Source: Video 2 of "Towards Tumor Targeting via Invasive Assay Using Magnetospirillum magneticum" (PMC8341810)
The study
The authors grow the magnetotactic bacterium Magnetospirillum magneticum (AMB-1), which carries magnetic organelles called magnetosomes. They co-incubate it with Chinese hamster ovary (CHO) cells, test steering with small electrical coils, and use electron microscopy and protein simulations to study how the two cell types interact.

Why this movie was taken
It is part of the basic characterisation of the AMB-1 culture, before any work with CHO cells. A tiny drop of culture hangs from a cover slip over a concave slide sealed with petroleum jelly, and is viewed by light microscopy (100x, oil immersion). The bacteria are in culture on their own; no fluorescent marker or stain is described for this assay, and no applied magnetic field is mentioned. There is a single view; the bright circle appears to be the microscope's field of view, possibly filmed through the eyepiece, and its edge may shift if the camera moves. No clock or scale bar is visible in the frames supplied, and the frame interval is not stated.

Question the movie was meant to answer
Are the AMB-1 cells in the hanging drop motile, and if so, how do they move?

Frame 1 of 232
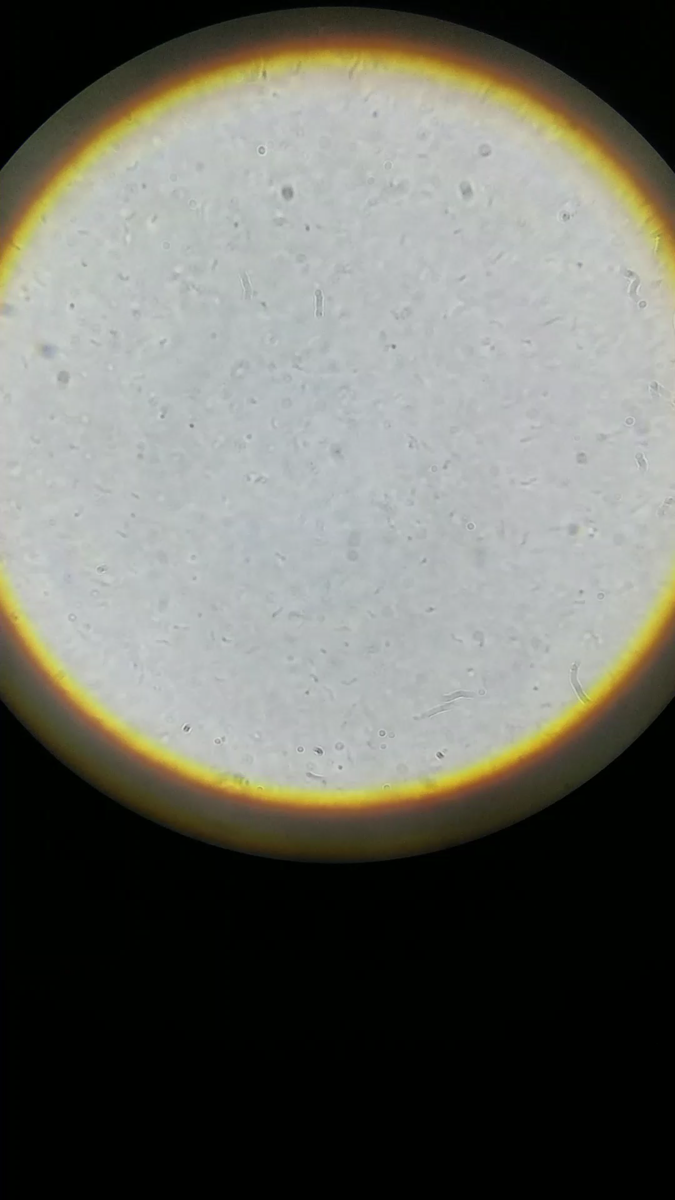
The drop holds a free-living population of *Magnetospirillum magneticum* AMB-1, and the question is whether these cells propel themselves. From other work, AMB-1 is a helical bacterium with a flagellum at each pole. Ion-driven motors turn the flagella, the body counter-rotates, and the cell can reverse direction without turning around. Its magnetosomes, membrane-bound magnetite crystals lined up along the cell, act as a compass needle: they orient the cell but do not push it. Oxygen sensing then biases swimming toward the low-oxygen water this species prefers; the air around a hanging drop could set up such a gradient.

Here, many short, thin, sometimes curved cells lie scattered through the drop, visible unstained because they refract light differently from the medium. Some are sharp and others blurred, so they occupy several depths. Their long axes point in mixed directions, with no obvious shared magnetic alignment. The few much longer, thicker, bent filaments may be undivided cells or chains, or another organism; the round bodies could be cells seen end-on, coccoid forms or debris.

One frame cannot show motility. Swimming should appear as independent, directed runs or reversals, whereas Brownian motion would give jitter in place and fluid flow would carry neighbours together.

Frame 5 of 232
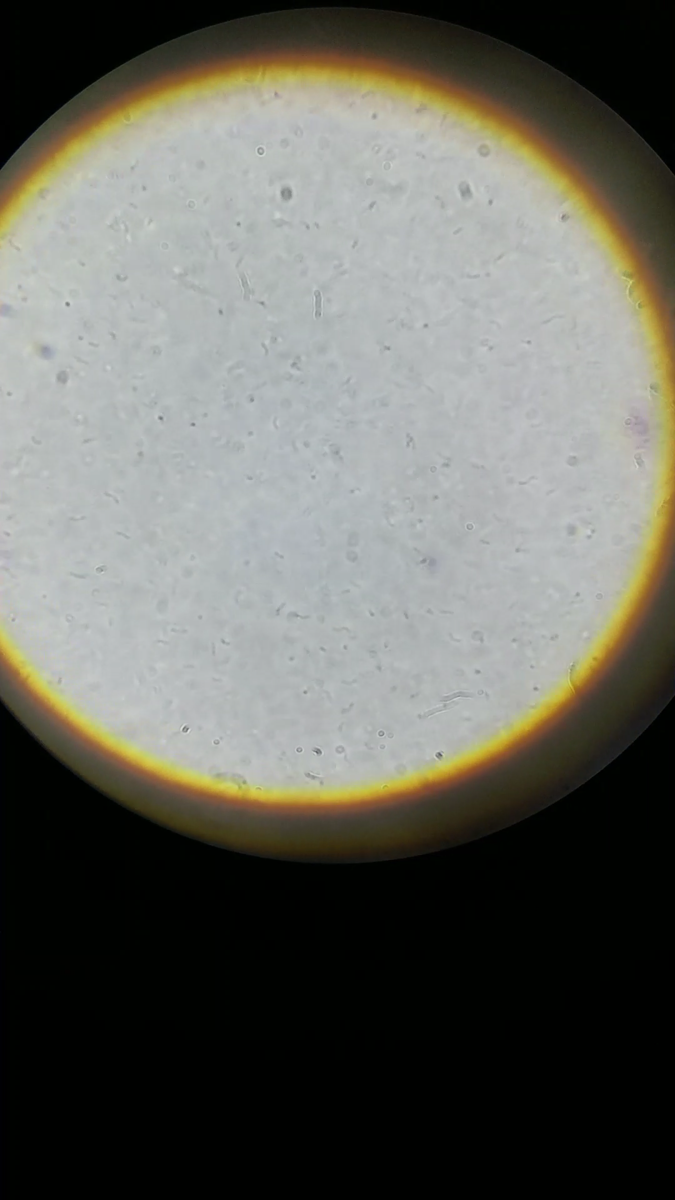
Some AMB-1 cells begin to advance steadily, which is the first hint of propulsion. Below mid-drop, one short dark cell moves a little further along its own long axis in each frame, covering rather more than one body length in four frame steps, and another slides along the lit edge in the upper drop. Steps that keep one direction suit a turning flagellum better than Brownian jitter, although four steps are few.

Other cells travel much less. One short rod in the upper part of the drop shifts slightly and rotates, while a rod and a curved cell nearby barely move, as expected if they are resting near the glass or not swimming. Still others come into view or fade over one or two frames, probably by moving through the thin layer in focus or by tilting.

The long filaments and several round bodies hold position, so bulk flow is not carrying everything along. They may be attached to the cover slip, or simply too large to diffuse far. The lit edge slides inward past these fixed bodies, an illumination shift rather than cell movement. Cell axes are mixed, with no obvious magnetic alignment.

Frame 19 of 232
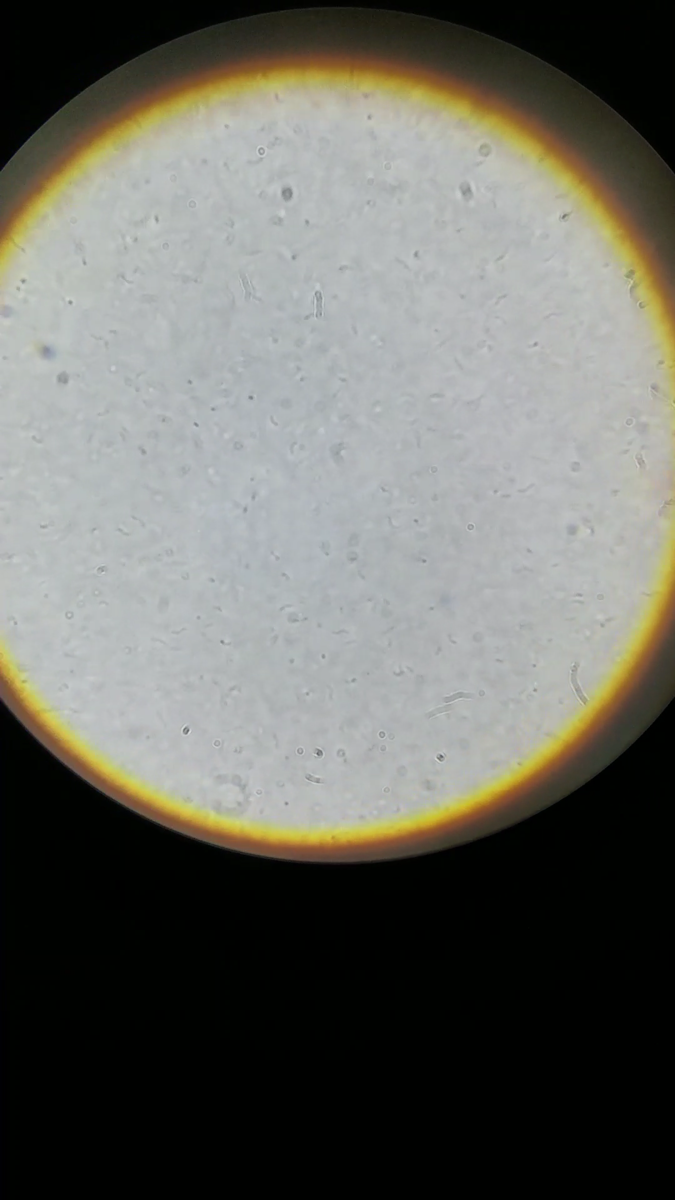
AMB-1 cells are now clearly swimming, while a minority stay put. Below mid-drop, one cell crosses the field on a nearly straight path of about four body lengths in nine frames, roughly 0.4 of a body length per frame. Others make similar runs in different directions among cells that hardly move. Net travel that grows steadily frame after frame needs a motor; Brownian steps would soon turn back on themselves.

These runs explain why the pattern of short rods and curved cells around the paired filaments is almost wholly different by the end of the interval: swimmers enter and leave the thin focal layer. The filaments and round bodies keep their spacing, and at least one short rod above the paired filaments holds its place. Size therefore cannot be the whole reason for immobility, and attachment to the cover slip is the likelier explanation for the fixed bodies. Runs in mixed directions also argue against a uniform current.

Cell axes show no strong common magnetic alignment. The long curved filament near the lower rim was already partly visible; shifting illumination exposed it, so it did not swim in.

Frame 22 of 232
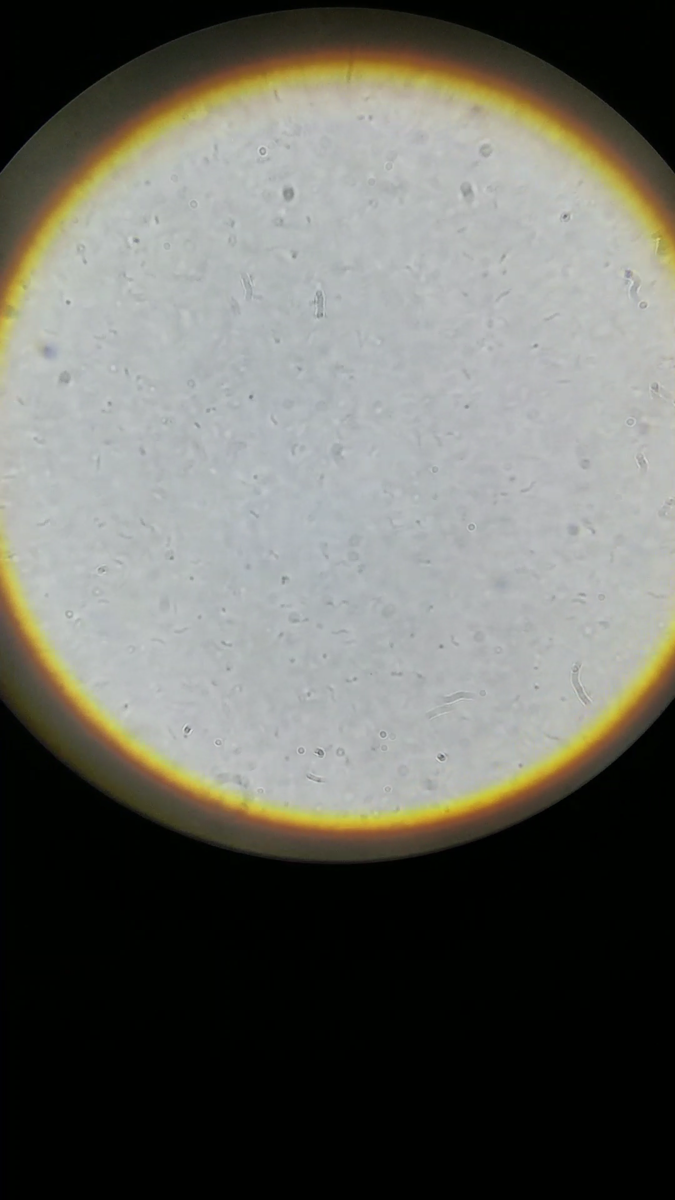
Over these three frame steps, swimmers and slow cells appear side by side. Toward the near side of the drop, beside two diffuse fixed bodies, a compact dark cell advances about one and a half body lengths in a straight line. Several others also make about a body length in one direction. That is short, but it continues the steady kind of motion seen in the longer interval before, so flagellar propulsion is the likely cause.

Other small cells wobble, tilt and shift slightly. In the lower part of the drop, a curved cell and its fainter neighbour stay together as a recognisable pair, the curved one creeping only a fraction of its length. Nearby, a short dark cell swings into a differently angled, longer-looking rod with little displacement, and another blurred cell sharpens almost in place. Brownian rotation and diffusion of micrometre-sized cells near the glass can explain these, though flagellar torque may contribute.

The culture is therefore mixed, with some cells swimming while others are parked, loosely held or inactive. The filaments and round bodies stay fixed, again arguing against bulk flow, and cell axes remain mixed.

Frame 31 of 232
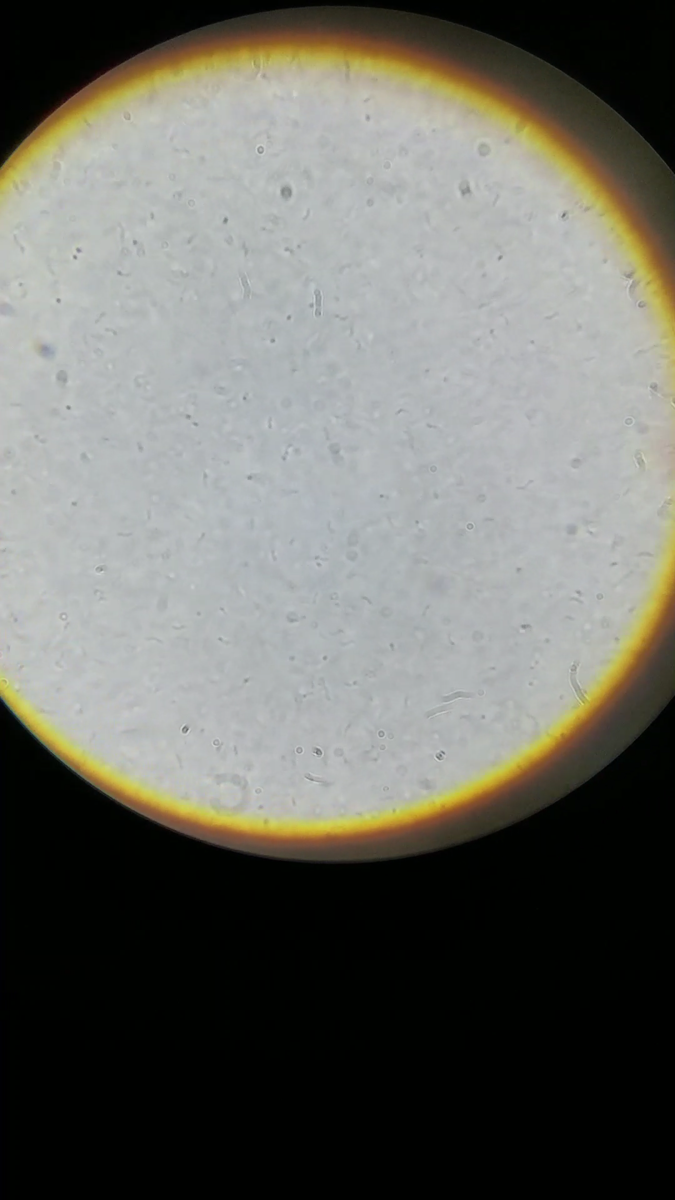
The small AMB-1 cells are not all equally mobile: swimmers pass while residents keep their places. In the upper drop, a compact dark cell travels a straight path just above the large dark round body, covering about three body lengths in nine frames, and another cell near the two diffuse bodies at the near side continues in a line of its own. These directed runs separate swimming from diffusion for the cells that make them.

In the lower part of the drop, the curved cell and its fainter neighbour remain a recognisable pair across the whole interval, with almost no net displacement. Freely diffusing cells of this size should wander apart, so the pair is probably weakly attached to the cover slip, perhaps by the body or a flagellum. A dark, compact cell nearby holds position at first, then is lost from that spot within about two frames, having left the focal layer, tilted or moved away.

The fixed filaments again exclude bulk drift, and cell axes remain mixed. The faint ring at the lower rim is only newly lit.

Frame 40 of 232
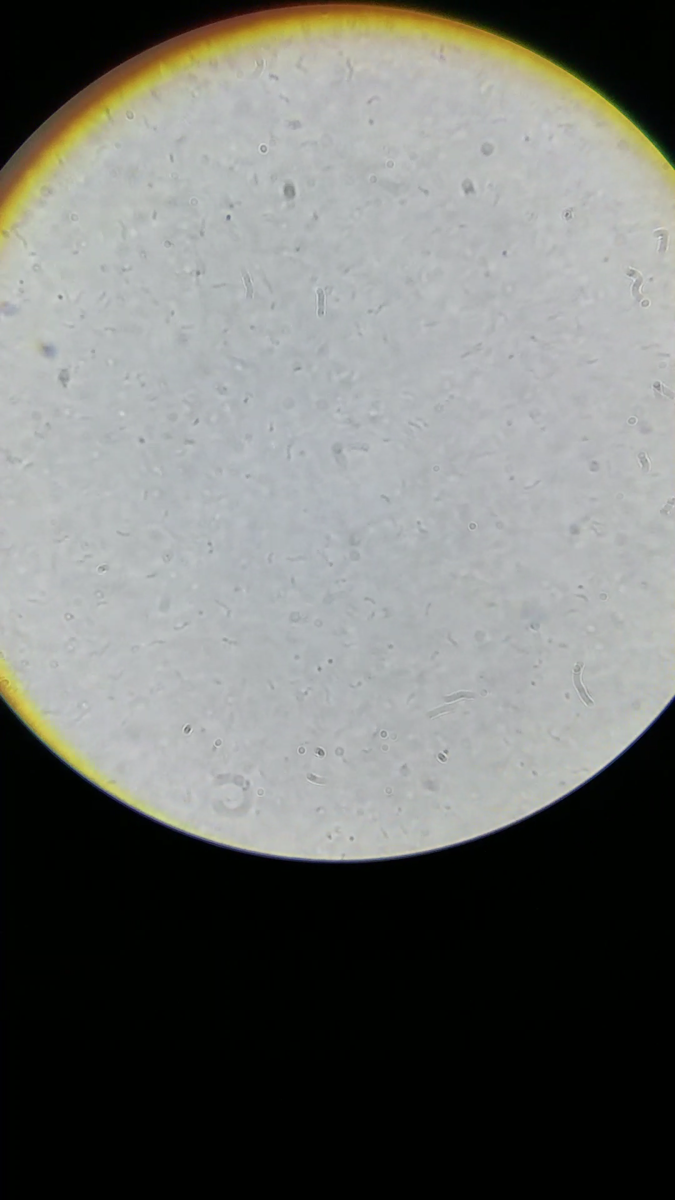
Swimming AMB-1 cells cross the focal layer in several directions while other cells hardly travel. Near the lower rim, one cell glides about four body lengths across the field in nine frames, and another, nearer mid-drop, runs at right angles to it at about half a body length per frame. Neighbours moving at right angles cannot be sharing a current, so each must be driving itself, presumably with its polar flagella.

One compact cell can be followed for contrast: relative to the fixed filaments nearby, it creeps by less than about its own length and changes contrast as it goes. It is probably diffusing, tethered or inactive.

The filaments and round bodies around it keep their spacing and shift only together, which is the view moving rather than flow in the drop. A diffuse spot does cross the region and reaches the compact cell, but its path follows the illumination shift, so it is probably dust in the optics and not a run.

The population therefore includes both vigorous swimmers and weakly mobile cells, and the swimmers account for much of the exchange in view. Cell axes remain mixed.

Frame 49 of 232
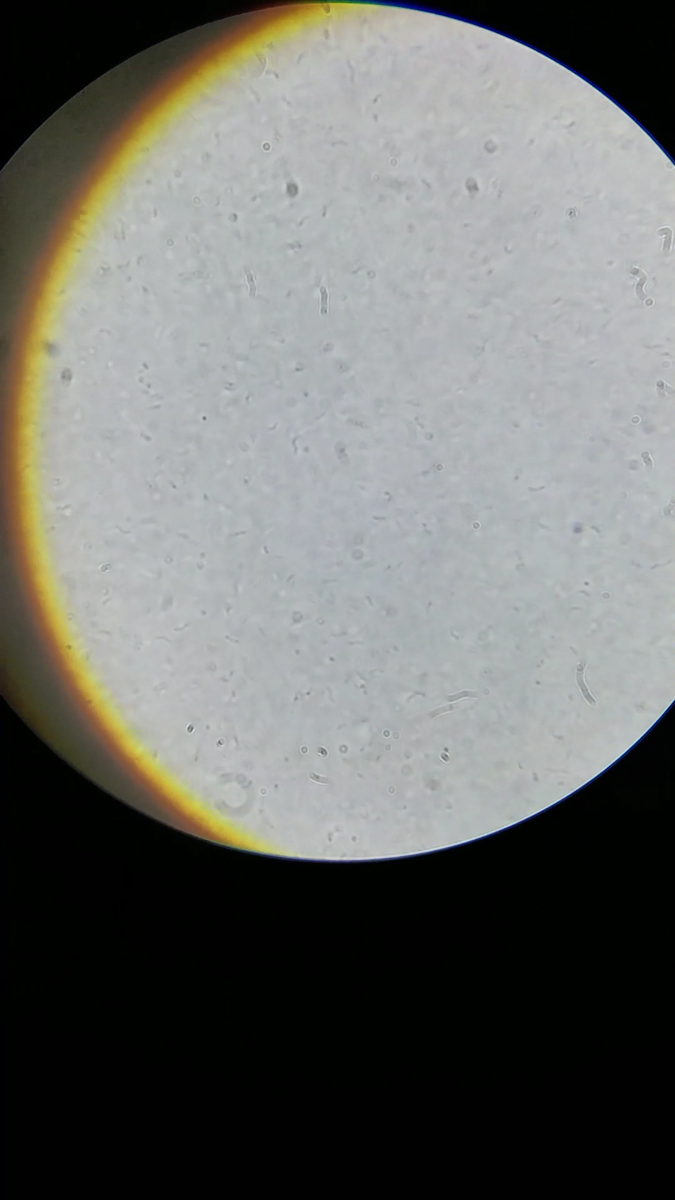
The small AMB-1 cells split into swimmers and residents, and both are clear in this interval. In the upper drop on the far side, one cell swims a straight path of more than four body lengths above the round body there, while two others below mid-drop and to its near side run toward each other from opposite sides of the drop. Each keeps its heading for many frames, which flagellar propulsion explains and diffusion does not.

The residents strengthen the case for attachment. In the lower part of the drop, a curved cell beside a fainter rod keeps its place and roughly its angle throughout, apart from the slight shift shared by the whole view. A cell free to diffuse should also rotate, so this one is probably held to the cover slip along its body rather than by a single flagellum, which would leave it free to pivot.

Around these residents, other short cells appear, fade or change angle as they swim or drift through the focal layer. The filaments and round bodies keep their spacing, so flow is not responsible. Cell axes remain mixed. I can follow no reversal here.

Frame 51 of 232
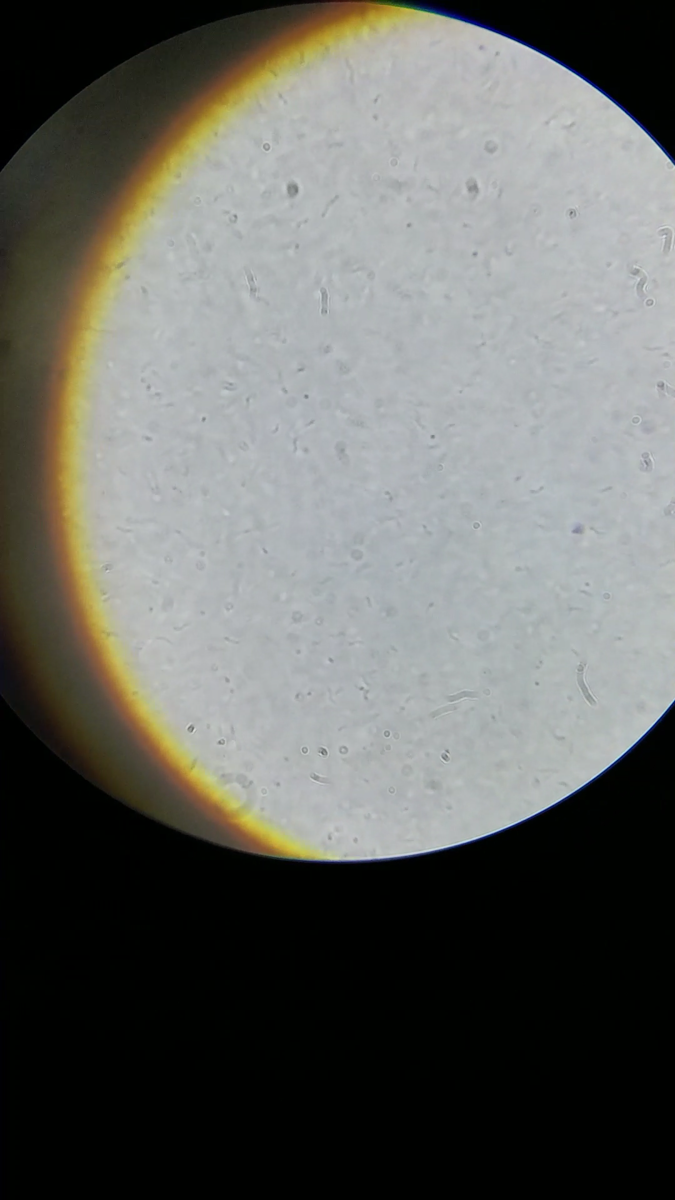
Over two frame steps, swimming AMB-1 cells keep their headings while others only reorient. In the lower drop, a faint rod on a straight course advances about one body length, and another on the opposite side continues the other way, both still on the runs they were making before. Holding a course like this is what sets them apart from jittering neighbours.

The clearest change of angle is in a short rod just above a fixed filament in the upper drop. It swings from nearly upright to oblique and looks longer by the next frame, then holds that pose. It probably tilted into the focal plane, with almost no travel, though a second cell may have lined up end to end with it. Brownian rotation, flagellar torque or pivoting on an attachment point could each do this.

In mid-drop, one compact dark cell stays put, while another sharpens within one frame and remains at its new spot, probably having come up or down into focus. The filaments keep their spacing, so flow remains unlikely. The two diffuse bodies at the lit edge were covered by shadow and did not leave.

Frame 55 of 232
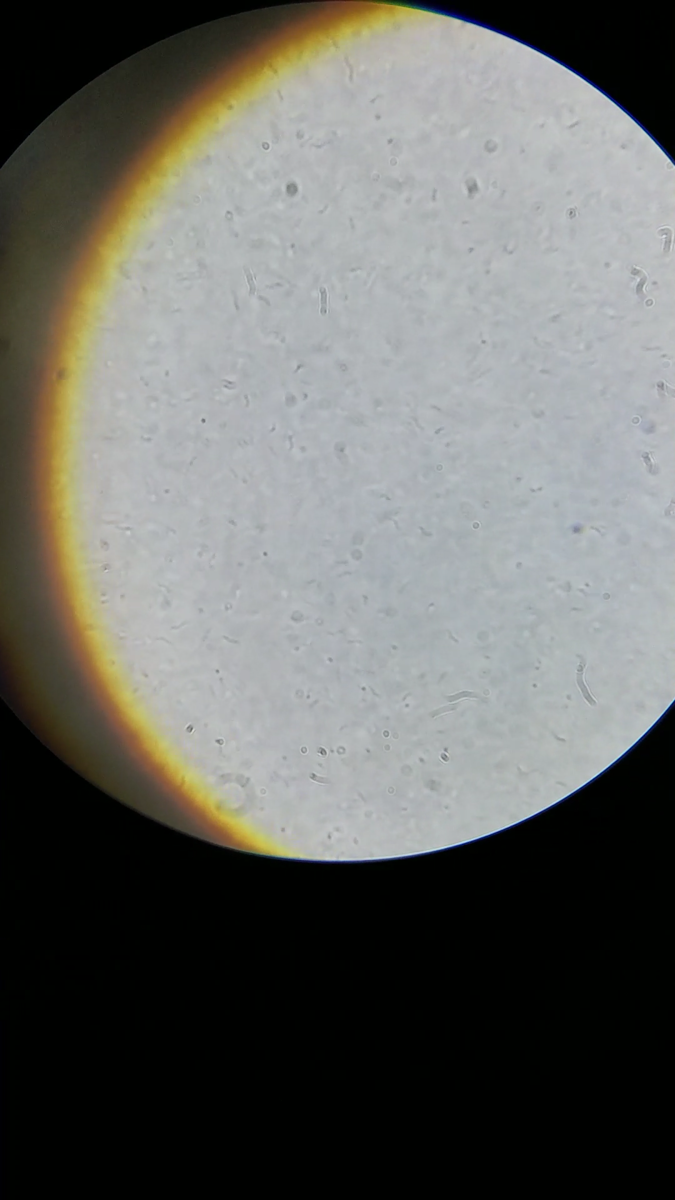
AMB-1 cells both swim and turn in three dimensions here. In the lower drop, one slender cell holds a straight course for about two body lengths in four frames, and left of mid-drop another moves steadily along its own axis by nearly the same distance in the opposite direction. Opposite headings at similar speed fit independent flagellar propulsion.

Among the cells that do not travel, one shows how a rod can pass for a round body. Left of mid-drop, a short oblique rod holds its pose, shrinks to a compact dark dot, and then stays a dot in almost the same place. It probably tipped end-on, which supports the suggestion that some small round bodies are rods seen along their axis, although one cell replacing another cannot be ruled out. Brownian rotation or flagellar torque could tip it.

Lower down, two wavy cells keep their places and angles, probably attached, while a third rod comes into focus between them and remains. A longer sinuous cell near the upper rim also appears within a frame and then stays. The filaments hold their spacing, and cell axes are mixed.

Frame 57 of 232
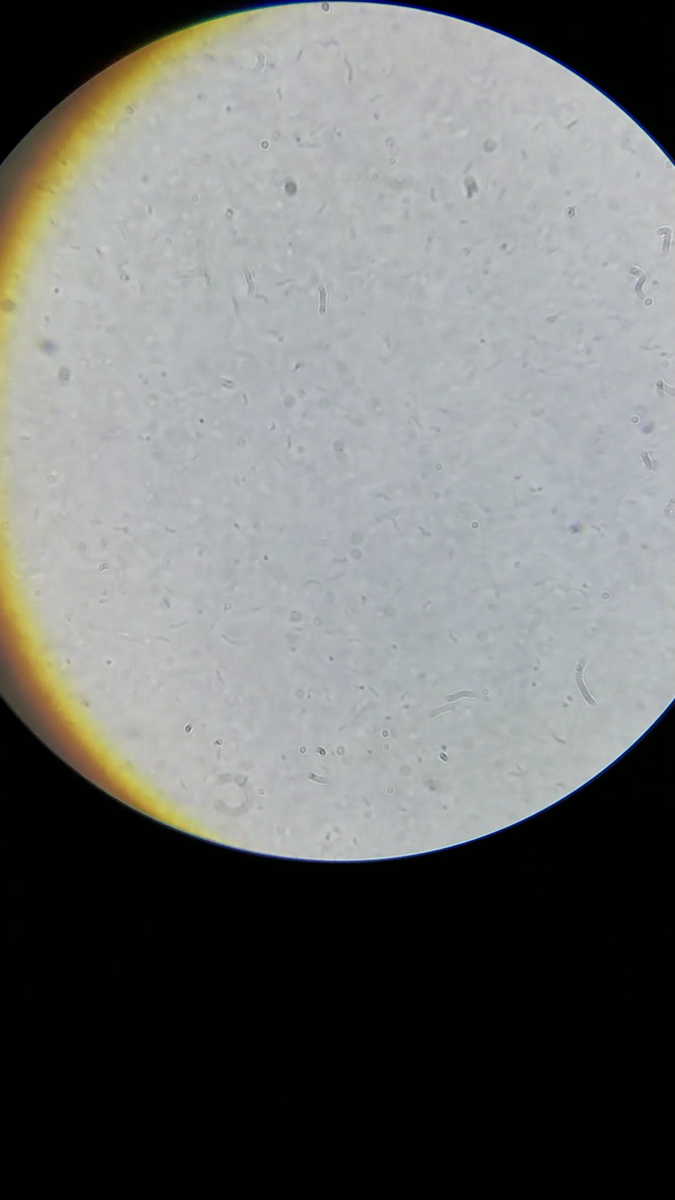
Most AMB-1 cells that can be compared kept both place and angle over these two frame steps, but a minority kept swimming. In the lower drop, the slender cell on a long straight course advances about another body length, and the cell left of mid-drop does nearly the same in the opposite direction. Only cells covering this much ground per frame stand out over so short a time.

Beside the paired filaments, by contrast, several short rods and a small curved cell hold their arrangement, and the cell that appeared to tip end-on is still a compact dot at the same spot. Attachment, or slow diffusion near the cover slip, could explain this stillness. The contrast between still and moving neighbours shows that the residents are not being carried by flow and that the swimmers are not either.

Cells toward the receding shadow are newly lit, not arriving. The two diffuse bodies reappear and keep their spacing from the fixed cells, which supports the reading that shadow had covered them.

